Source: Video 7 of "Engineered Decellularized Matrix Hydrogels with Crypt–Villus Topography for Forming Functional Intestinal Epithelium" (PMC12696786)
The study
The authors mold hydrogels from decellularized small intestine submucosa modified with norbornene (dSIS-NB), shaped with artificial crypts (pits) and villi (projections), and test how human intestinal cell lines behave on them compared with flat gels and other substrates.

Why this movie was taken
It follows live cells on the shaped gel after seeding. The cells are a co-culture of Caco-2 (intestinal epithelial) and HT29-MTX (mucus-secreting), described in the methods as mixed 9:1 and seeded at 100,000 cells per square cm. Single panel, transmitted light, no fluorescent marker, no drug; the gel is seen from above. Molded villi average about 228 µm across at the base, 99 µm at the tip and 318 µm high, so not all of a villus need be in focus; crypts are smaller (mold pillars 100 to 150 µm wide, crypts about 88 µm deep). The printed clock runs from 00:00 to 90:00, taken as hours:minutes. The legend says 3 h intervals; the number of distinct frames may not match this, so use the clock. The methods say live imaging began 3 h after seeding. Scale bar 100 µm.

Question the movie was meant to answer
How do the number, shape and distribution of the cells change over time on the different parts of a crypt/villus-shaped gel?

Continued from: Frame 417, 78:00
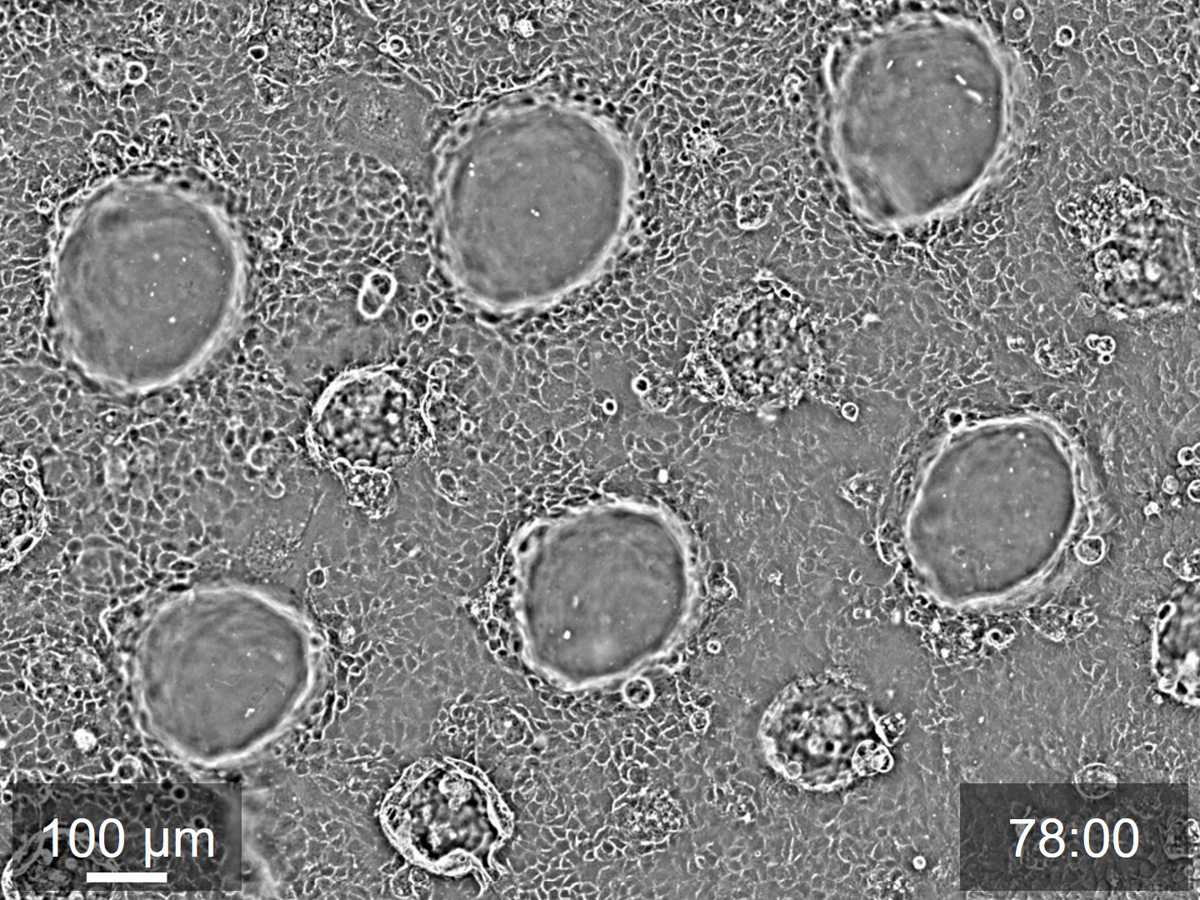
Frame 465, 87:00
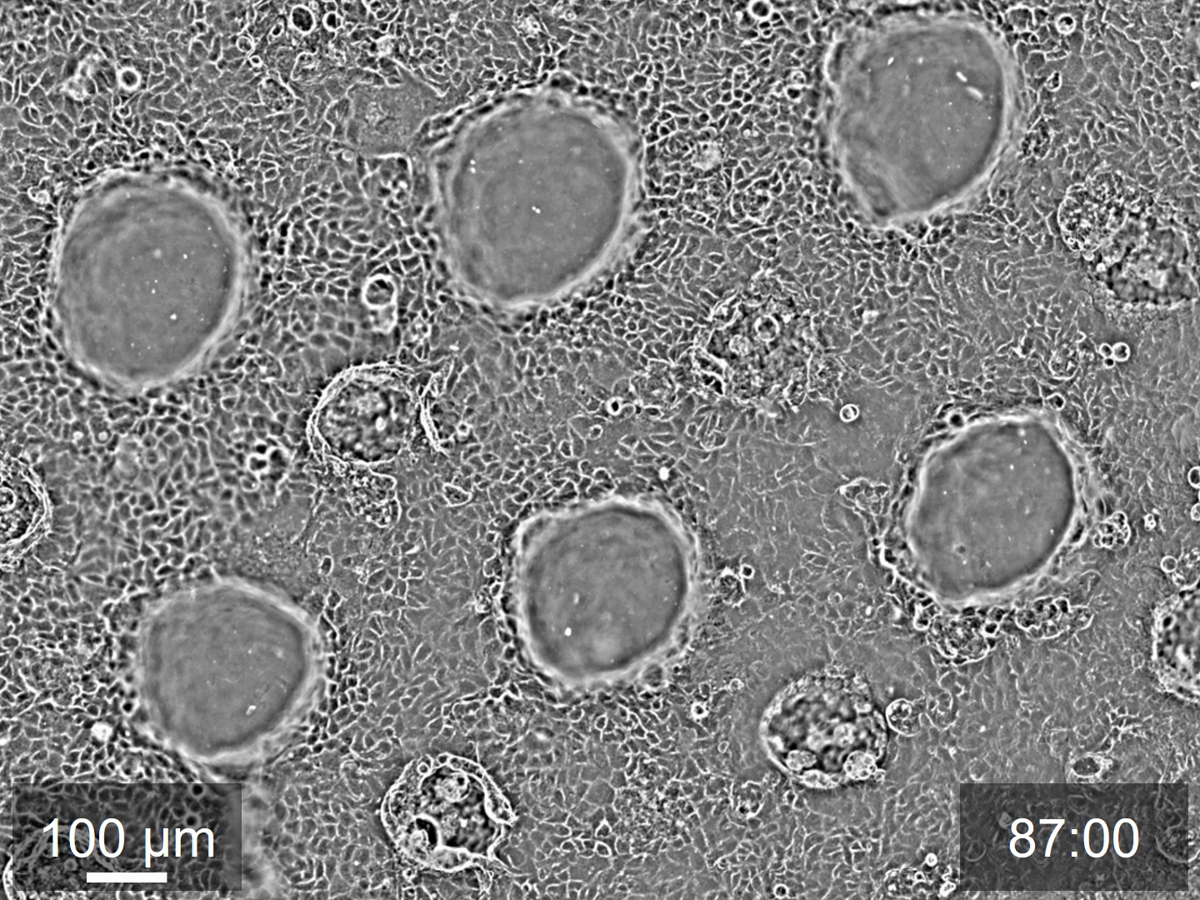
The joined layer is maturing from the left, with cells packing into a tight mosaic while those toward the lower right stay thinner and fainter. Ragged groups around the lower-left and lower central villi give way to crisp polygons reaching both bases, as expected if crowding, probably helped by division, makes cells narrower and taller; better focus may contribute. The giant flat cell beside the upper central villus persists, but small cells encroach on its margins. At the site of its lost counterpart only bright debris remains within a closed mosaic.

Local clusters rearrange. The bud below the left-central crypt broadens and joins a neighbouring lobe, while the thin line beside it persists, so it was not a brief strand. At the lower-right crypt, the rim cluster parts by 81:00 to 84:00: one portion comes to lie inside the crypt, while a round body stays outside, perhaps extruded or dying cells. A clear pocket opens in the bottom crypt's mass from 84:00. Cells under the right villus spread into lobes against the base. Below and beyond it, a thin-walled ring is small at 81:00, larger at 84:00, then smaller again, so such rings can deflate.

Blurred mottling keeps changing inside the villus outlines, consistent with cells on the walls, which this plane cannot resolve.

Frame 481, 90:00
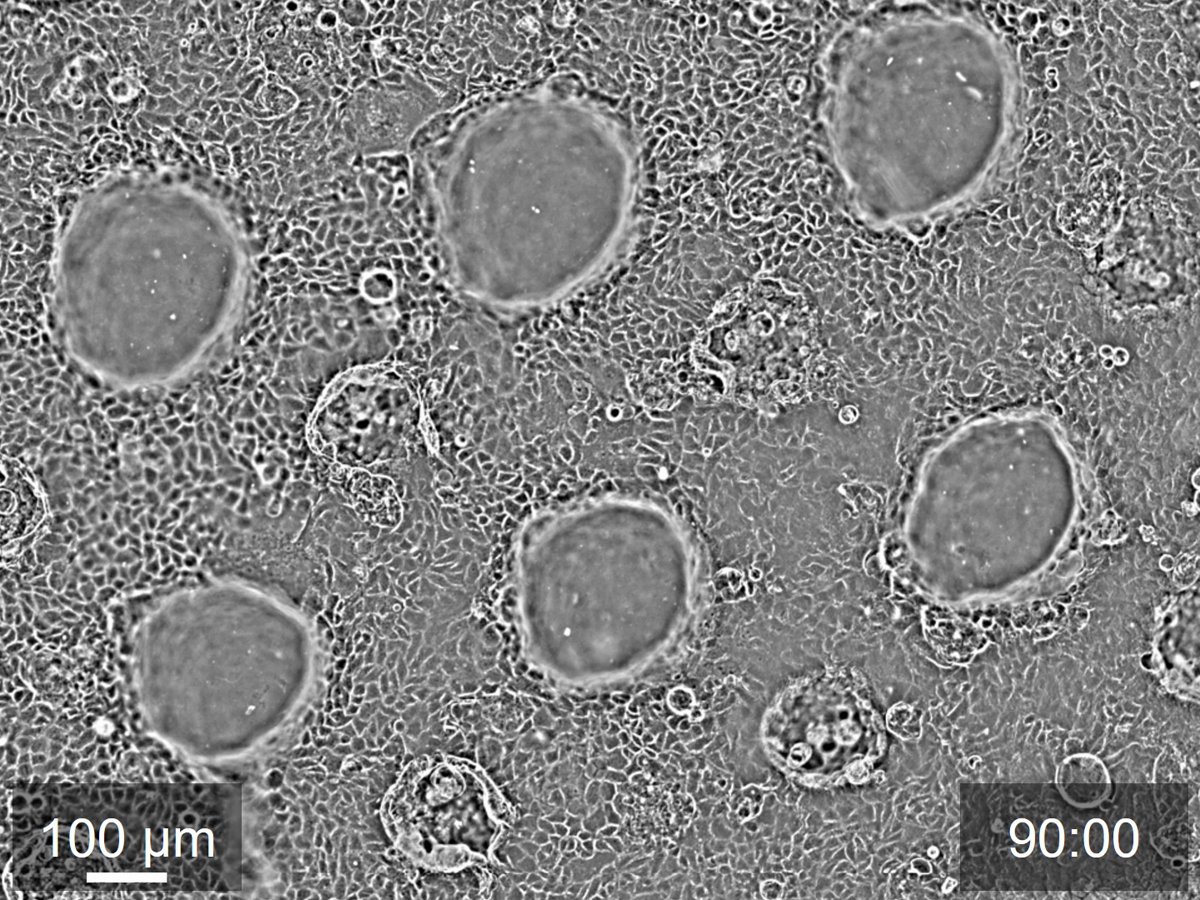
The joined layer keeps its overall pattern, tightly packed toward the left and fainter toward the lower right, while some local clusters round up or open inside. Below the right villus, a small oval, clear-centred body about 35 µm across becomes a thin-walled ring about 65 µm across. This swelling follows an earlier rise and fall at the same place, which suits a cell-lined cyst that fills with ions and water and then leaks or collapses, although a vesicle or swollen dying cell is possible. A smaller ring near the lower central villus also grows, from about 18 to 33 µm.

Cells at the right villus base gather into clearer lobes, and the bottom crypt's dark pocket fills, so remodelling continues despite coverage. The round body beside the lower-right crypt stays put, weakening the idea of free extrusion.

Over 90 hours, the cells have spread from scattered groups into a layer joining flat gel and crypts. Outlines between the upper villi have shrunk by about a third since the gaps closed, so division very probably contributed. Villus walls and tips are not in focus, but changing, blurred texture inside every outline suggests that cells have spread onto the walls; this study's fixed samples show villi covered by day 3.

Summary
Human Caco-2 and HT29-MTX cells build a connected layer on shaped intestinal matrix by gripping the gel, spreading, joining and then crowding. At 00:00, about 3 h after seeding, most are round on the flat gel or heaped in crypts, where gravity probably collected them. From 03:00 many flatten, some along crypt rims and villus bases. From 12:00 to 24:00 they form colonies and thin sheets with smooth edges, as expected if actomyosin pulls on cadherin-joined cells. Those edges advance and retreat, and some crypts partly clear.

From 30:00 to 60:00 the sheets fuse around shrinking pockets of bare gel. The last large pocket is closed by 63:00, and crypts refill with clustered, cobbled cells. Afterwards cells pack into a polygonal mosaic, densest in the left and upper field. Between the upper villi, median outline area falls from about 330 µm² (63:00) to 230 µm² (90:00) while the outlines counted there rise from 107 to 152. With no gaps left to close, this points to division, though no mitosis was followed.

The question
The movie answers this partly. On flat gel, cells change from scattered and round (00:00) to spread colonies (24:00), sheets around gaps (42:00), a joined layer (63:00) and tighter polygons (90:00), with packing still uneven. Crypts start full of round cells, several partly clear by 24:00 to 42:00, and all those in view hold lumpy, cobbled masses by 63:00 to 90:00. Villus bases gain crowded rings of cells, first at the upper central villus from about 45:00. Villus walls and tips are out of focus, but blurred texture that changes from frame to frame spreads inside every outline, from about 48:00 at the lower-left villus to 78:00 at the left and lower central ones, probably cells climbing the walls. The study's fixed samples (Video 8) show villi covered by day 3. Coverage and local density rise; the total cell number isn't measured, and the two cell lines can't be separated.

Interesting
1. Gaps keep smooth, taut borders for many hours, then close quickly. The pocket below the left villus holds near 10,000 µm² from 33:00 to 54:00, then closes by 60:00 to 63:00. Smooth-edged holes also last for days on the study's flat gel, so villi are not needed. In other epithelia, crawling and a contractile actomyosin cable share gap closure, with gap shape setting the balance [PMC4510701]. I am confident of the sequence, not the cause. Live actin imaging, with myosin or Rac inhibition, could separate these.

2. A few very large flat cells sit within the mosaic. One between the upper central and upper-right villi, about 85 µm across, turns into a beaded cluster between 72:00 and 75:00, and neighbours cover its footprint by 75:00; another beside the upper central villus remains to 90:00. I am confident of the event and moderately confident that it is one cell dying. Nuclear and membrane labels, a caspase reporter and faster imaging would show ploidy, death and how neighbours close the site.

3. Clear-centred rings form and change size. A thick-walled one between the left and upper central villi grows from about 28 µm (36:00) to 40 µm (90:00). A thin-walled one below the right villus rises and falls from 81:00 to 87:00, then reaches about 65 µm at 90:00. They may be fluid-filled cysts, suggesting polarized transport and leakage, or swollen dying cells. My confidence is low. ZO-1 and apical marker staining, a death dye and CFTR inhibition or forskolin would test this.

